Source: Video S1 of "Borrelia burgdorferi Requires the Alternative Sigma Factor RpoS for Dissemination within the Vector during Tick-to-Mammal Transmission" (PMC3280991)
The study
The authors compare wild-type Lyme disease spirochetes with a mutant lacking RpoS (ΔrpoS), in feeding ticks and in culture, to test what RpoS does during the tick phase of the life cycle. Part of the work concerns round bodies, an unusual spherical form of the bacterium.

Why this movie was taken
WT-gfp or ΔrpoS-gfp bacteria (both carry GFP driven by the flaB promoter) were kept 4 days in nutrient-limiting RPMI to obtain round bodies. An equal volume of BSK-II, the rich Borrelia growth medium, was then added and the bacteria were filmed in real time on an Olympus BX41 light microscope. Bacteria appear white on black; the text does not say whether this film is epifluorescence or darkfield. There are two segments, one per strain, probably WT first (the order is not confirmed by a label). Clock in seconds at upper left, possibly restarting for the second segment; scale bar 25 µm. The green strip at the right edge is unexplained.

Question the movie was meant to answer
Does the form of round bodies change after BSK-II is added, how and how soon, and do the two strains differ?

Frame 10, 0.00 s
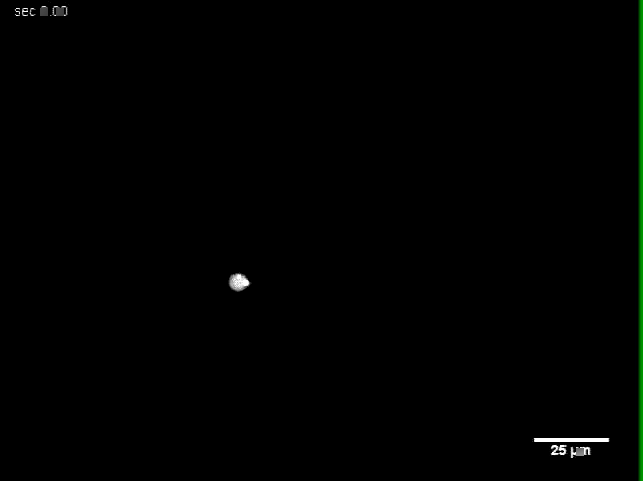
The system is a single *Borrelia burgdorferi* round body that has abandoned its spirochete form. Normally this bacterium is a thin flat wave, about 10-20 µm long and 0.3 µm wide (PMC5595309). Its periplasmic flagella, anchored near both poles, wrap around the peptidoglycan-bounded protoplasmic cylinder beneath a loose, fluid outer membrane, and they give the cell both its shape and its motility. In round bodies induced by water or human serum, electron microscopy elsewhere shows the cylinder folded inside an expanded outer membrane with its double membrane intact (PMC4339653), so the spiral machinery is probably stored rather than lost.

After four days in RPMI, this cell is a compact sphere roughly 6 µm across, with no extended helical body. The size may be inflated by glare, or the sphere may hold more than one cell. A brighter knob at one edge, tapering to a short point, is probably coiled cylinder pressing outward or a protruding cell end, though a membrane bleb is possible. If the signal is flaB-driven GFP, it marks cytoplasm, and its retention suggests an intact cell but does not prove viability.

The opening card names this strain as WT-gfp and puts BSK-II addition at about 1.5 s, so this is the starved wild-type baseline. BSK-II will restore nutrients and also change osmolarity. The test is whether the sphere then reopens, how fast, and whether that requires RpoS.

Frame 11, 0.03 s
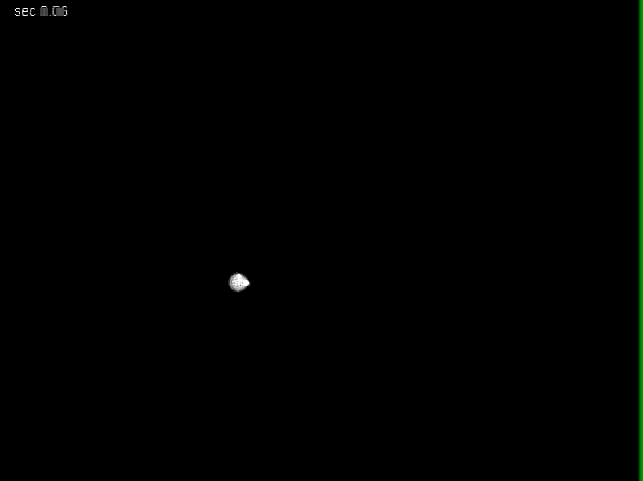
The round body has not visibly changed: over about 0.06 s by the movie's own clock, it keeps its compact outline and the bright, tapered knob stays on the same side. The slight difference in grain within the sphere is no more than frame-to-frame flicker, so it is not evidence that the protoplasmic cylinder is moving inside.

This stillness says little about viability or RpoS. In normal spirochetes, flagella-driven waves run at roughly 5-10 per second and cells swim a few micrometres per second, so even an active cell would complete only part of a wave and shift by a fraction of a micrometre in this time. Outgrowth that depends on new protein synthesis would take far longer still. The knob's persistence fits a fixed feature of the cell, but does not separate coiled cylinder from a membrane bleb.

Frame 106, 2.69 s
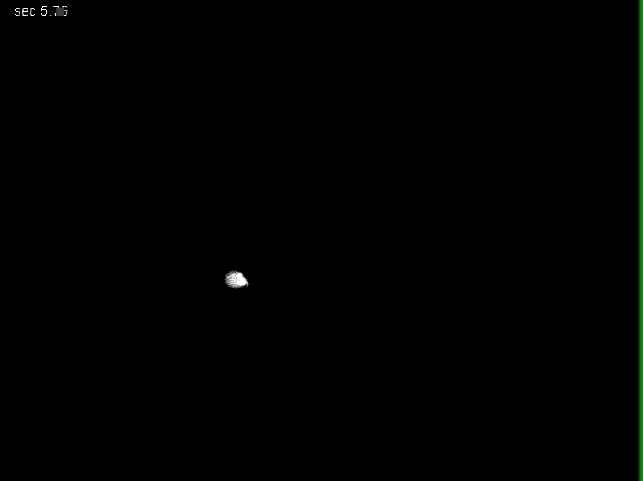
The wild-type round body ignores the arrival of BSK-II for about four seconds, then abruptly begins to lose its symmetry. The opening card puts addition at about 1.5 s on the movie's clock, but the cell is not jolted then and keeps its nearly spherical outline until about 5.6 s. The brief dimming near 1 s comes before addition and reverses with the knob intact, so it is probably a focus shift.

During the wait the body dims by about a third while the knob stays bright and a second, smaller bright spot stands out on the same side. The body regains its brightness just as its shape changes, so this is more likely slow focus drift than loss of GFP. The two spots may be places where folded protoplasmic cylinder lies densest.

By 5.76 s the cell is oval and its bright material has spread into a wedge ending in a fine, bent tip. The tip makes a protruding cell end somewhat likelier than a plain membrane bleb. A delay of 4.2 s fits slow mixing of the medium, or a threshold in membrane tension, better than an instant reaction, and is still too short for much new gene expression. The body has also shifted by roughly 1 µm, so it may simply have rolled. Continued lengthening of the tip would distinguish emergence from rolling.

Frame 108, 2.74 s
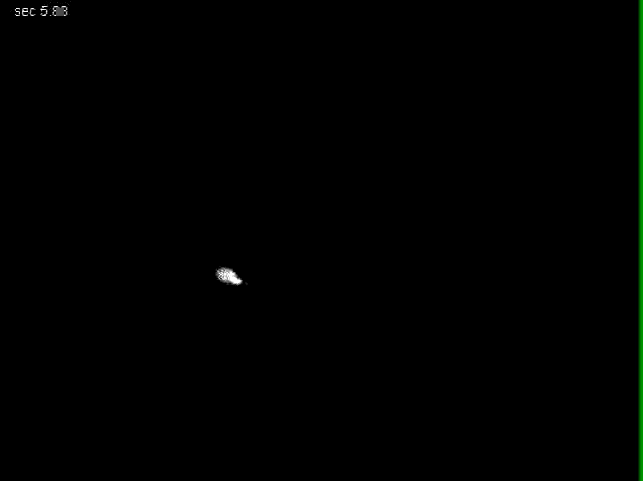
The round body is now drawing out into a club: a narrowing body leads into a bright neck, with a faint speck just beyond it. Over roughly 0.1 s on the movie's clock, most of it in the second half, the rounded end moved about 3.5 µm away while the speck stayed where the bent tip had been. The body also lengthened from about 8 to 9 µm as it narrowed, so the cell seems to lengthen rather than simply drift. The gap before the speck may hide a thin stretch of protoplasmic cylinder too dim to register.

This favours a cell end emerging from the sphere, and makes rolling alone less likely, though a tilted cell swinging side-on could look similar. The rounded end moved at tens of micrometres per second, well above the few micrometres per second of ordinary swimming, so elastic unfolding, a flagellar jerk against a tip stuck to the glass, or fluid flow are all possible. Any of these would use existing structures, as 0.1 s is too short for new synthesis. No helical wave is visible yet, so motility has not been shown to return.

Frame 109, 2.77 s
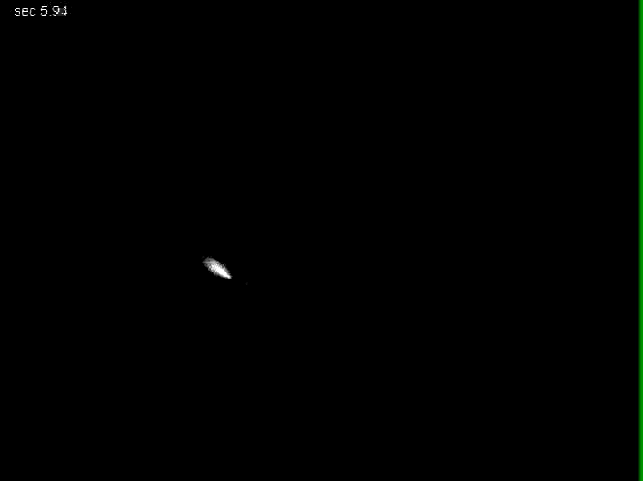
The round body is pulling away from its own tip, with its blunt end leading and the bright neck following. In about 0.06 s on the movie's clock, both ends shift by about half a body length in the same direction, while the body lengthens only slightly and narrows into a spindle.

The faint speck does not move: it stays where the bent tip had been, and now lies about 5 µm behind the neck. The likeliest reading is that one cell end is stuck there and the body is paying out a stretch of protoplasmic cylinder too thin or too far out of focus to register. No connection is visible, so a shed membrane fragment or a residue of an earlier video frame remains possible.

At roughly 85 µm per second, the leading end moves far faster than normal *Borrelia* swimming, so flagella alone cannot explain it. Fluid drag on a body tethered by its tip, elastic recoil of folded cylinder, or both together could. Motion smear along the path could produce part of the spindle shape, so the body's outline alone does not show how much cylinder has unfolded.

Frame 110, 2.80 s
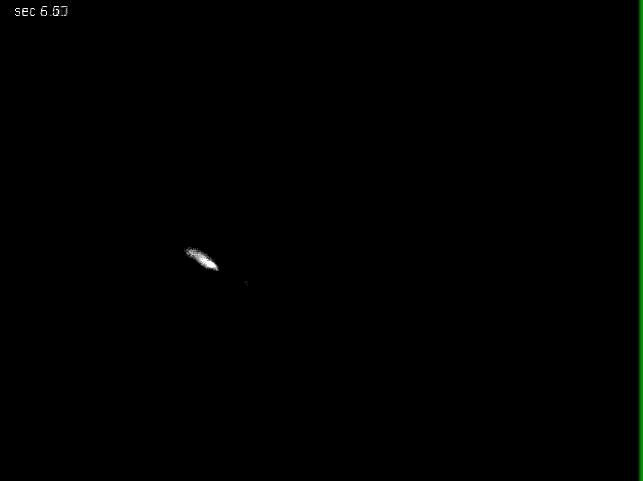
The body keeps running away from its stationary tip, blunt end first, and its outline shows no helical wave or bending that would point to flagellar drive. In about 0.06 s on the movie's clock the leading end gains nearly 7 µm, a speed of roughly 110 µm per second, while the bright trailing end gains about 5 µm. Swimming *Borrelia* manage only a few micrometres per second.

The spindle is therefore getting longer, now nearly 13 µm, as well as moving. This fits protoplasmic cylinder being drawn out of the sphere by fluid drag or elastic release, though smear during so fast a movement would exaggerate the length. The brightest region stays at the rear, as expected if dense, folded cylinder persists there.

The speck remains in place while the gap to the body widens to about 10 µm. A fixed speck and a receding body are what a cell anchored by one end would show, but the stretch between them is still invisible, so a fragment left behind cannot be excluded. Conversion to a spirochete is not yet shown.

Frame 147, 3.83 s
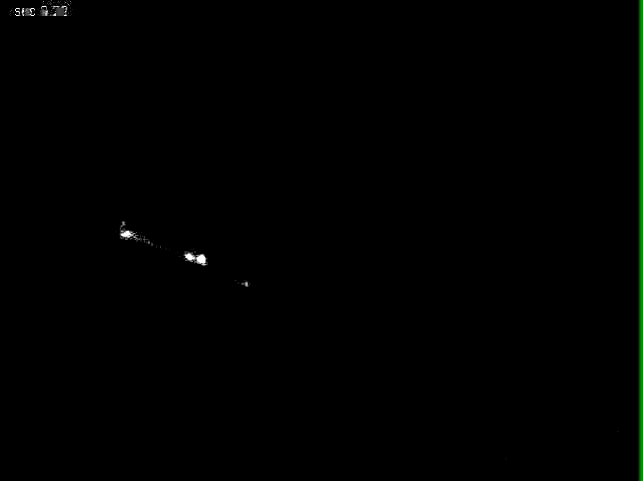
The round body has opened into an elongated, probably spirochete-like structure. Just after 6 s on the movie's clock its bright mass split: one part ran ahead at about 50 µm per second while two bright beads stayed where the spindle had been. By about 6.4 s a continuous thread joined them, ending in a hooked, wavy tip. The whole opening took about 0.7 s from the first loss of symmetry. The thread persists while its ends hold still, so it is not motion smear.

The stationary speck has brightened, with faint dots leading toward the beads, so it is probably the structure's other, anchored end. From speck to hook it spans about 46 µm: some 29 µm of thread beyond the beads and 17 µm of faint trail behind them. One spirochete is usually 10-20 µm long (PMC5595309), so the sphere may have held an undivided chain or more than one cell. The beads could be cylinder still folded in outer membrane, or swollen junctions between cells.

Such speed implies release of stored cylinder, not new synthesis. Elastic recoil or fluid drag against the stuck end could drive it; flagella alone are too slow. The movement stops abruptly once the thread is straight, as if its slack had run out. Afterwards the ends stay put and the thread only dims, probably from loss of focus, though partial recoiling is possible. No travelling wave yet shows restored motility.

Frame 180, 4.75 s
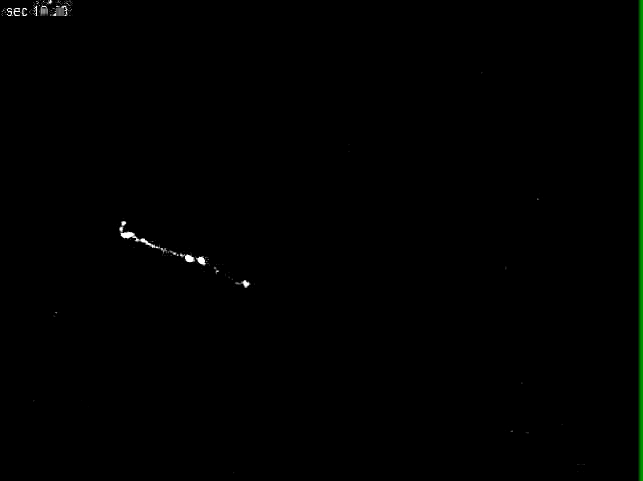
The opened structure has now settled. Over about 2 s on the movie's clock, its hooked end, the paired beads and the far speck all hold position, so the rapid release is over and nothing is folding back. The thread faded and the beads blurred together, then both sharpened again along the same path, which makes the partial recoiling I suggested unlikely. The late brightening comes with new background specks, so it reflects focus or image gain rather than new GFP.

Dots now nearly bridge the beads and the speck, strengthening the case for one continuous thread anchored at its far end. Its steady length of about 46 µm is at least twice that of a usual spirochete, so continuous need not mean a single cell. The beads are probably stretches where cylinder remains folded: electron microscopy elsewhere shows blebs with partly folded cylinder as a stage between spirochete and round body (PMC4339653).

The hook and the nearly straight thread keep the same shape throughout, although active flagella would drive roughly 10-20 waves in this time. The cell may be held taut by adhesion to the glass, or its flagella may not be turning. It has regained length, but not yet visible motility.

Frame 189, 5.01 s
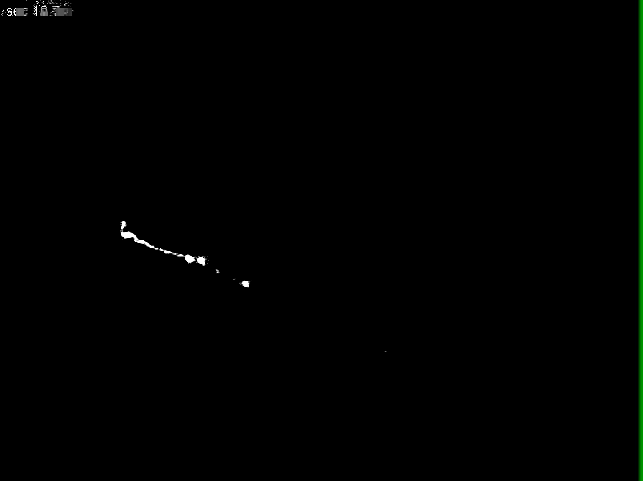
The opened cell stays fully extended and does not visibly change for about another half second on the movie's clock. Its hooked end, thread, paired beads and far end all keep their positions. The thread looks more solid at the end, but this comes in a single step and the background grain clears at the same time, so it is probably a video effect rather than new GFP or thickening of the protoplasmic cylinder.

The faint trail between the beads and the far end flickers, but its dots keep reappearing along the same line. This modestly supports one continuous cell, with a stretch too thin or too far out of focus to register steadily. A second cell or a membrane strand is still possible.

No wave passes along the thread, although actively turning flagella would produce several in this time. The extended form is therefore stable without visible beating, but the beads show no sign of unfolding further.

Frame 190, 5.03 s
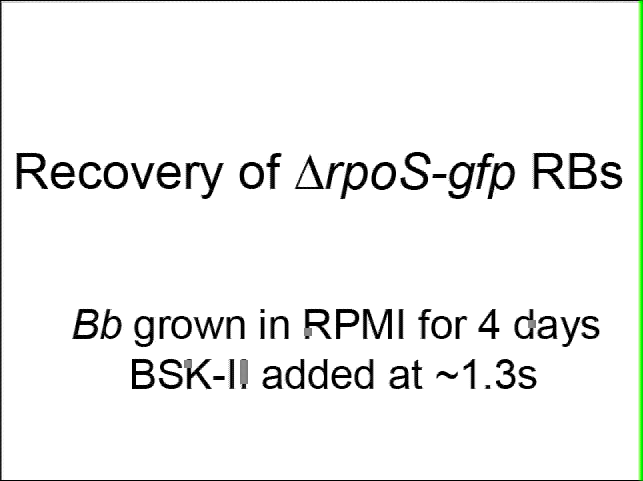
The wild-type recording ends with its cell still extended, and the title card now identifies the next bacteria as ΔrpoS-gfp round bodies. No cell is visible, so nothing can yet be said about the mutant.

The mutant has also spent four days in RPMI, and BSK-II is added at about 1.3 s, presumably on its own clock. That is close to the 1.5 s given for wild type, so each strain has about a second of starved baseline and the delays can be compared directly. The wild-type cell began to open about 4.2 s after addition and was fully extended within about 0.7 s of starting.

That is too fast for new RpoS-dependent transcription and translation to be the likely cause. If the mutant opens after a similar delay, its stored cylinder and flagella can be released without RpoS. If it stays round, RpoS may have shaped the cell earlier, during starvation, though one cell per strain would be weak evidence either way.

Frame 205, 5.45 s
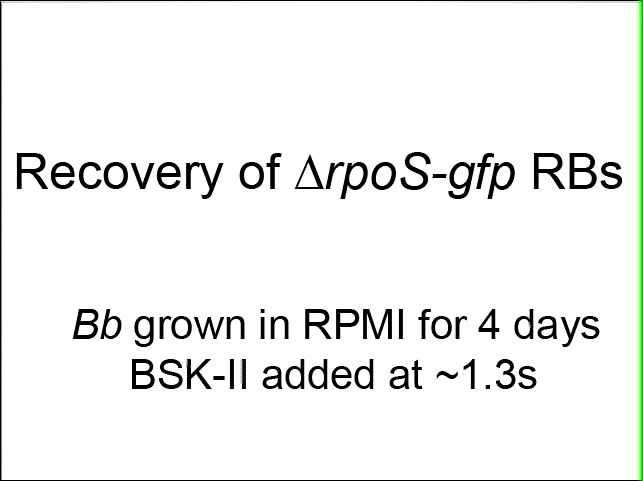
No bacterium is in view: the ΔrpoS-gfp title card simply stays up, so this interval adds nothing about either strain. The wild-type cell's beads and stiff, unbeating thread remain the last evidence for that strain.

One expectation is worth setting before the mutant appears. In other work, *Borrelia* flagellar genes, including flaB, are transcribed by the housekeeping sigma factor, σ70, rather than by RpoS. The mutant should therefore carry flagella and express GFP without RpoS, and a failure to open could not easily be blamed on missing flagella. A defect would more likely lie in how the cell envelope and protoplasmic cylinder were packed or maintained during starvation, though that is a guess. The useful comparison will be the mutant's shape before and after about 1.3 s, when the card says BSK-II is added.

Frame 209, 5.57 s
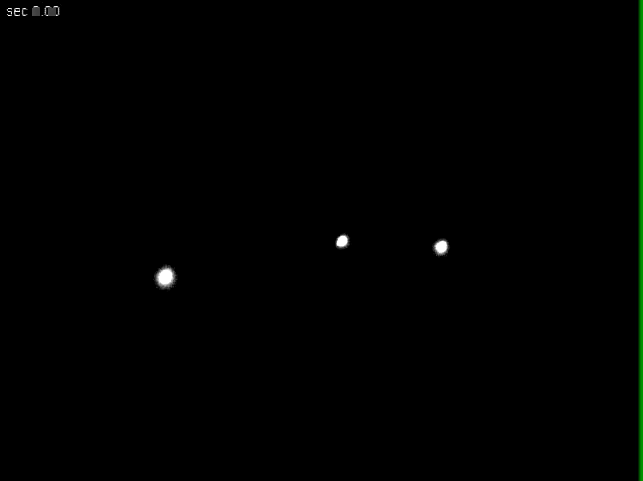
The Δ*rpoS* mutant now appears as three separate round bodies. Because its clock starts again at 0.00, before BSK-II goes in at about 1.3 s, they should represent the starved baseline. If they are intact cells, *Borrelia* can round up during four days in RPMI without RpoS, so any strain difference would have to lie in how the round form is maintained or reversed.

All three cells are compact and nearly circular, with no thread, tail or wavy end, and they lack the tapered knob the wild-type cell showed at its start. That might mean the protoplasmic cylinder is wholly enclosed, but saturated signal could hide a thin projection or internal folds. The strong signal, if it is GFP, fits *flaB* expression that does not need RpoS, though dead cells might also keep it. The larger, hazier cell may hold more folded material or simply sit out of focus. Three cells make a somewhat better test than one.

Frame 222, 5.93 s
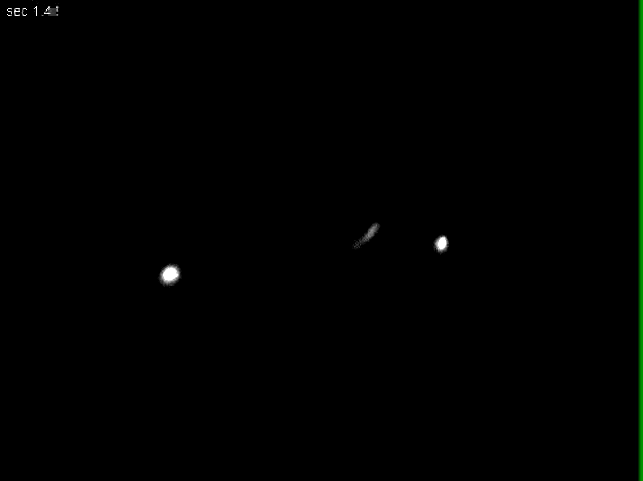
The Δ*rpoS* round bodies stay stable while starved, then are disturbed just as BSK-II arrives. Through about 1.2 s on the movie's clock, all three cells keep their compact outlines and positions, with no sign of spontaneous opening or swimming.

By about 1.4 s, the middle cell has jumped about two cell widths and become a faint, slightly curved streak, while the outer two shift only slightly and stay compact. Inflow most simply explains this: a loosely attached cell swept along while its neighbours hold to the glass. Its signal would then be smeared along its path, accounting for the dimness without loss of GFP. The wild-type cell showed no such jolt at its own addition time, so BSK-II may have reached the two fields differently, which matters when their delays are compared.

Real uncoiling of the protoplasmic cylinder is also possible, since the wild-type cell opened within a similar fraction of a second once it started. The test is whether the streak becomes a lasting thread or regains its round outline once it slows. So far, the mutant has not been shown to convert.

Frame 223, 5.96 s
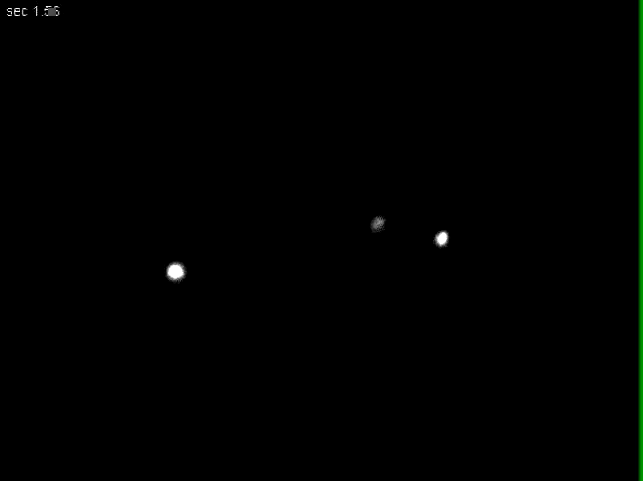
The middle Δ*rpoS* cell is still a round body that was swept along by the inflow, and it has not opened. Within roughly 0.1 s on the movie's clock, its streak collapses to a small, roughly round spot where the streak's leading end was. A released protoplasmic cylinder should have left a lasting thread, as in the wild-type cell, so the streak was most likely motion smear. Rapid recoiling, or a thread swinging end-on, is possible but less likely.

The cell stays dim although it has slowed, so smear alone no longer explains the lost brightness. It has probably been lifted out of focus, though leakage of cytoplasmic GFP through a damaged envelope cannot be excluded.

The two outer cells also drift slightly while staying compact, so I probably overstated their grip on the glass. All three have felt the disturbance without extending, but only about 0.3 s after BSK-II addition, too early to call the mutant unresponsive.

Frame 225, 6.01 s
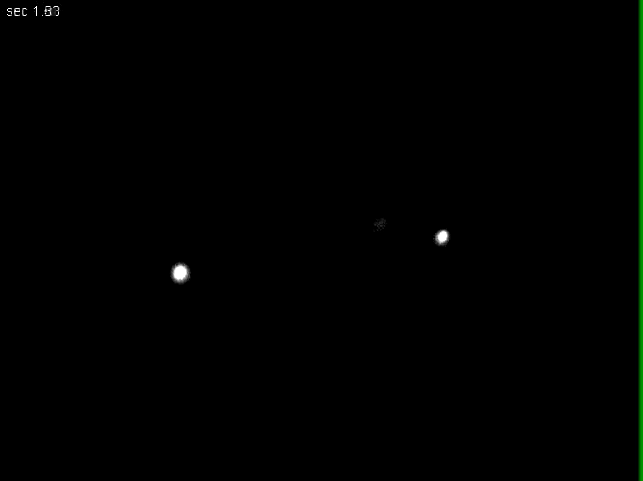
The two outer Δ*rpoS* cells remain closed round bodies about 0.5 s after BSK-II arrives, while the middle cell fades almost to nothing. Over roughly a quarter of a second on the movie's clock, the outer cells keep compact, bright outlines and put out no tip or thread. They move only slightly and by different amounts, which fits residual flow past loosely held cells rather than swimming.

The middle cell dims steadily in nearly the same place and leaves no thread, so uncoiling looks less likely still. It probably left the focal plane, although defocus should also broaden it, and the spot does not widen; dark clipping could hide that, or it may be a decaying video remnant of a cell already gone. Lysis with GFP escape could be this fast, but BSK-II is usually at least as concentrated as RPMI, so osmotic bursting is not the obvious explanation.

The wild-type cell also held its shape for seconds before opening, so the mutant still needs time.

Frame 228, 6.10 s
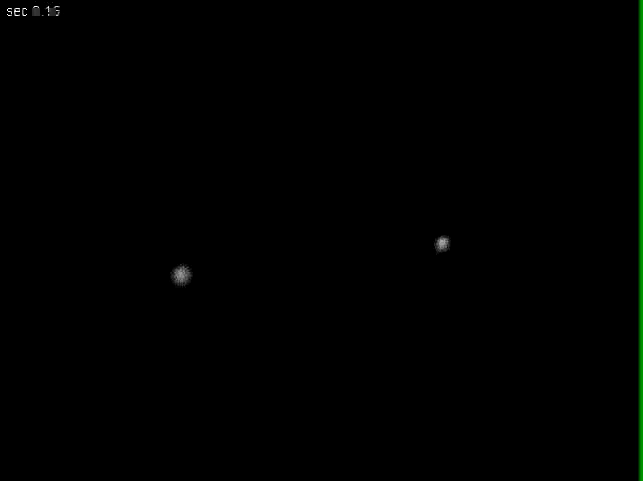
The two remaining Δ*rpoS* cells are still closed round bodies about 0.8 s after BSK-II arrives, and neither has released a thread. They stay bright and compact to about 2.0 s on the movie's clock, then both dim sharply in a single step of roughly 0.1 s while keeping nearly the same outlines. Two separate cells are unlikely to lyse or lose GFP at the same instant, so a shared cause such as a focus or illumination change, or a video transition, is far more likely.

With the glare gone, each cell shows a fairly even disc with no resolved coil, though fine structure could be lost in the grain. A faint projection could also fall below detection.

The cell nearest the vanished one drifts by about half its width, the other less, consistent with weak residual flow. The middle cell has now disappeared without leaving a thread, so its fate remains unknown. The wild-type cell took seconds to open, so the mutant's response is still undecided.

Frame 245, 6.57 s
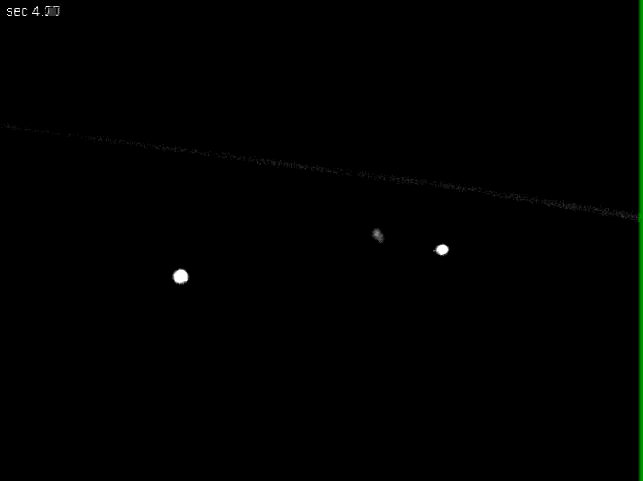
The Δ*rpoS* cells are still closed round bodies about 3 s after BSK-II arrives. Both outer cells dim further, then recover together by about 3 s on the movie's clock, with smaller, sharper outlines. That points to refocusing and makes lysis or GFP loss unlikely. The even discs I described last time were therefore probably defocused and said little about internal coils.

A faint third cell also comes into view, probably the swept-away middle cell returning toward focus, though it could be another. It stays compact and oval, and its long axis swings, consistent with tumbling. The cell nearest it is slightly oval with a minute point on one side. This could be a protruding cylinder end like the wild-type knob, but it does not lengthen.

The straight line that appears at the end crosses the whole field, far too long for one spirochete, so it is not released cylinder. No mutant thread has emerged, but the wild-type cell also waited for seconds.

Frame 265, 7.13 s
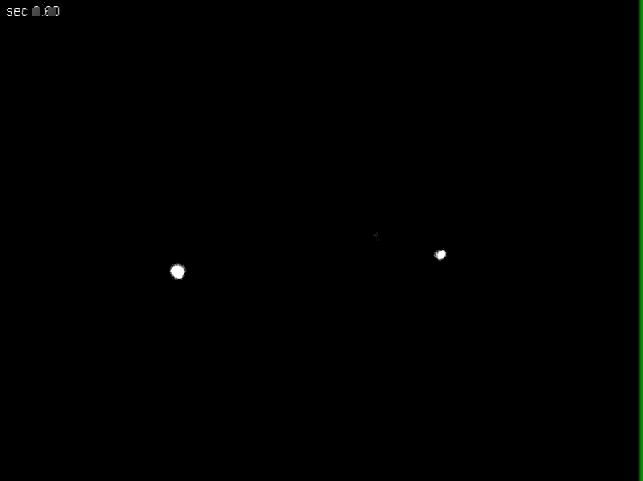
The Δ*rpoS* cells remain closed round bodies about 5 s after BSK-II arrives, with no thread emerging between roughly 4.2 and 6.6 s on the movie's clock. The wild-type cell had begun to open about 4.2 s after its own addition, so the mutant is now about a second later. That difference is small, and a few mutant cells against one wild-type cell are weak evidence for a real delay.

The two bright cells shift by less than half a cell width, in roughly opposite directions and mostly in the last quarter second, which fits local flow or jostling better than a slide movement; neither shows a swimming wave. The cell with the minute point shrinks to a bright core with a dimmer side lobe. This could be a bleb or a folded cylinder end, but it does not lengthen as the wild-type tip did.

The faint cell fades in place while the farthest cell stays bright. It is probably sinking or rising out of focus, though bleaching or GFP leakage is possible. The field-wide line was gone by the next video frame, about 0.1 s later, confirming it was not released cylinder.

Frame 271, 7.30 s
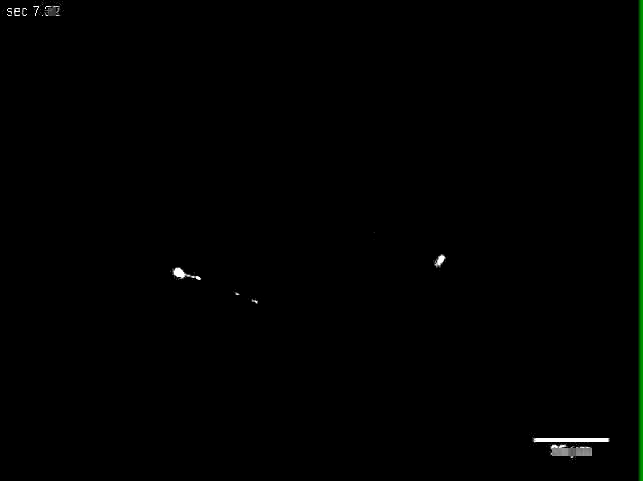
The farthest Δ*rpoS* cell now appears to open about 5.5 s after BSK-II arrives, against about 4.2 s for wild type, so RpoS is probably not needed for this step. On the movie's clock, it is round at 6.7 s, has a short spur at 6.84 s and a thread about 6 µm long by 6.96 s. Two bright dots appear farther along a slightly curved path, up to about 28 µm from the body. They move outward by another micrometre or more, then hold with the thread to 7.3 s, so this is neither motion smear nor simply sharper focus on something already still.

The bright body remains but is clearly smaller, suggesting that only part of the protoplasmic cylinder has unfolded. As in wild type, the speed fits release of stored cylinder. The dots may belong to the same cell, but the gap is unresolved and the span is long for one spirochete, as it was in wild type. No wave indicates motility.

The cell with the minute point becomes elongated and two-lobed in the same quarter second but releases no thread, so it may be partly unfolding or merely turned. Both cells had just been nudged, and their changing together suggests a shared trigger, such as flow or the arrival of medium. A focus change could account for part of what is seen.

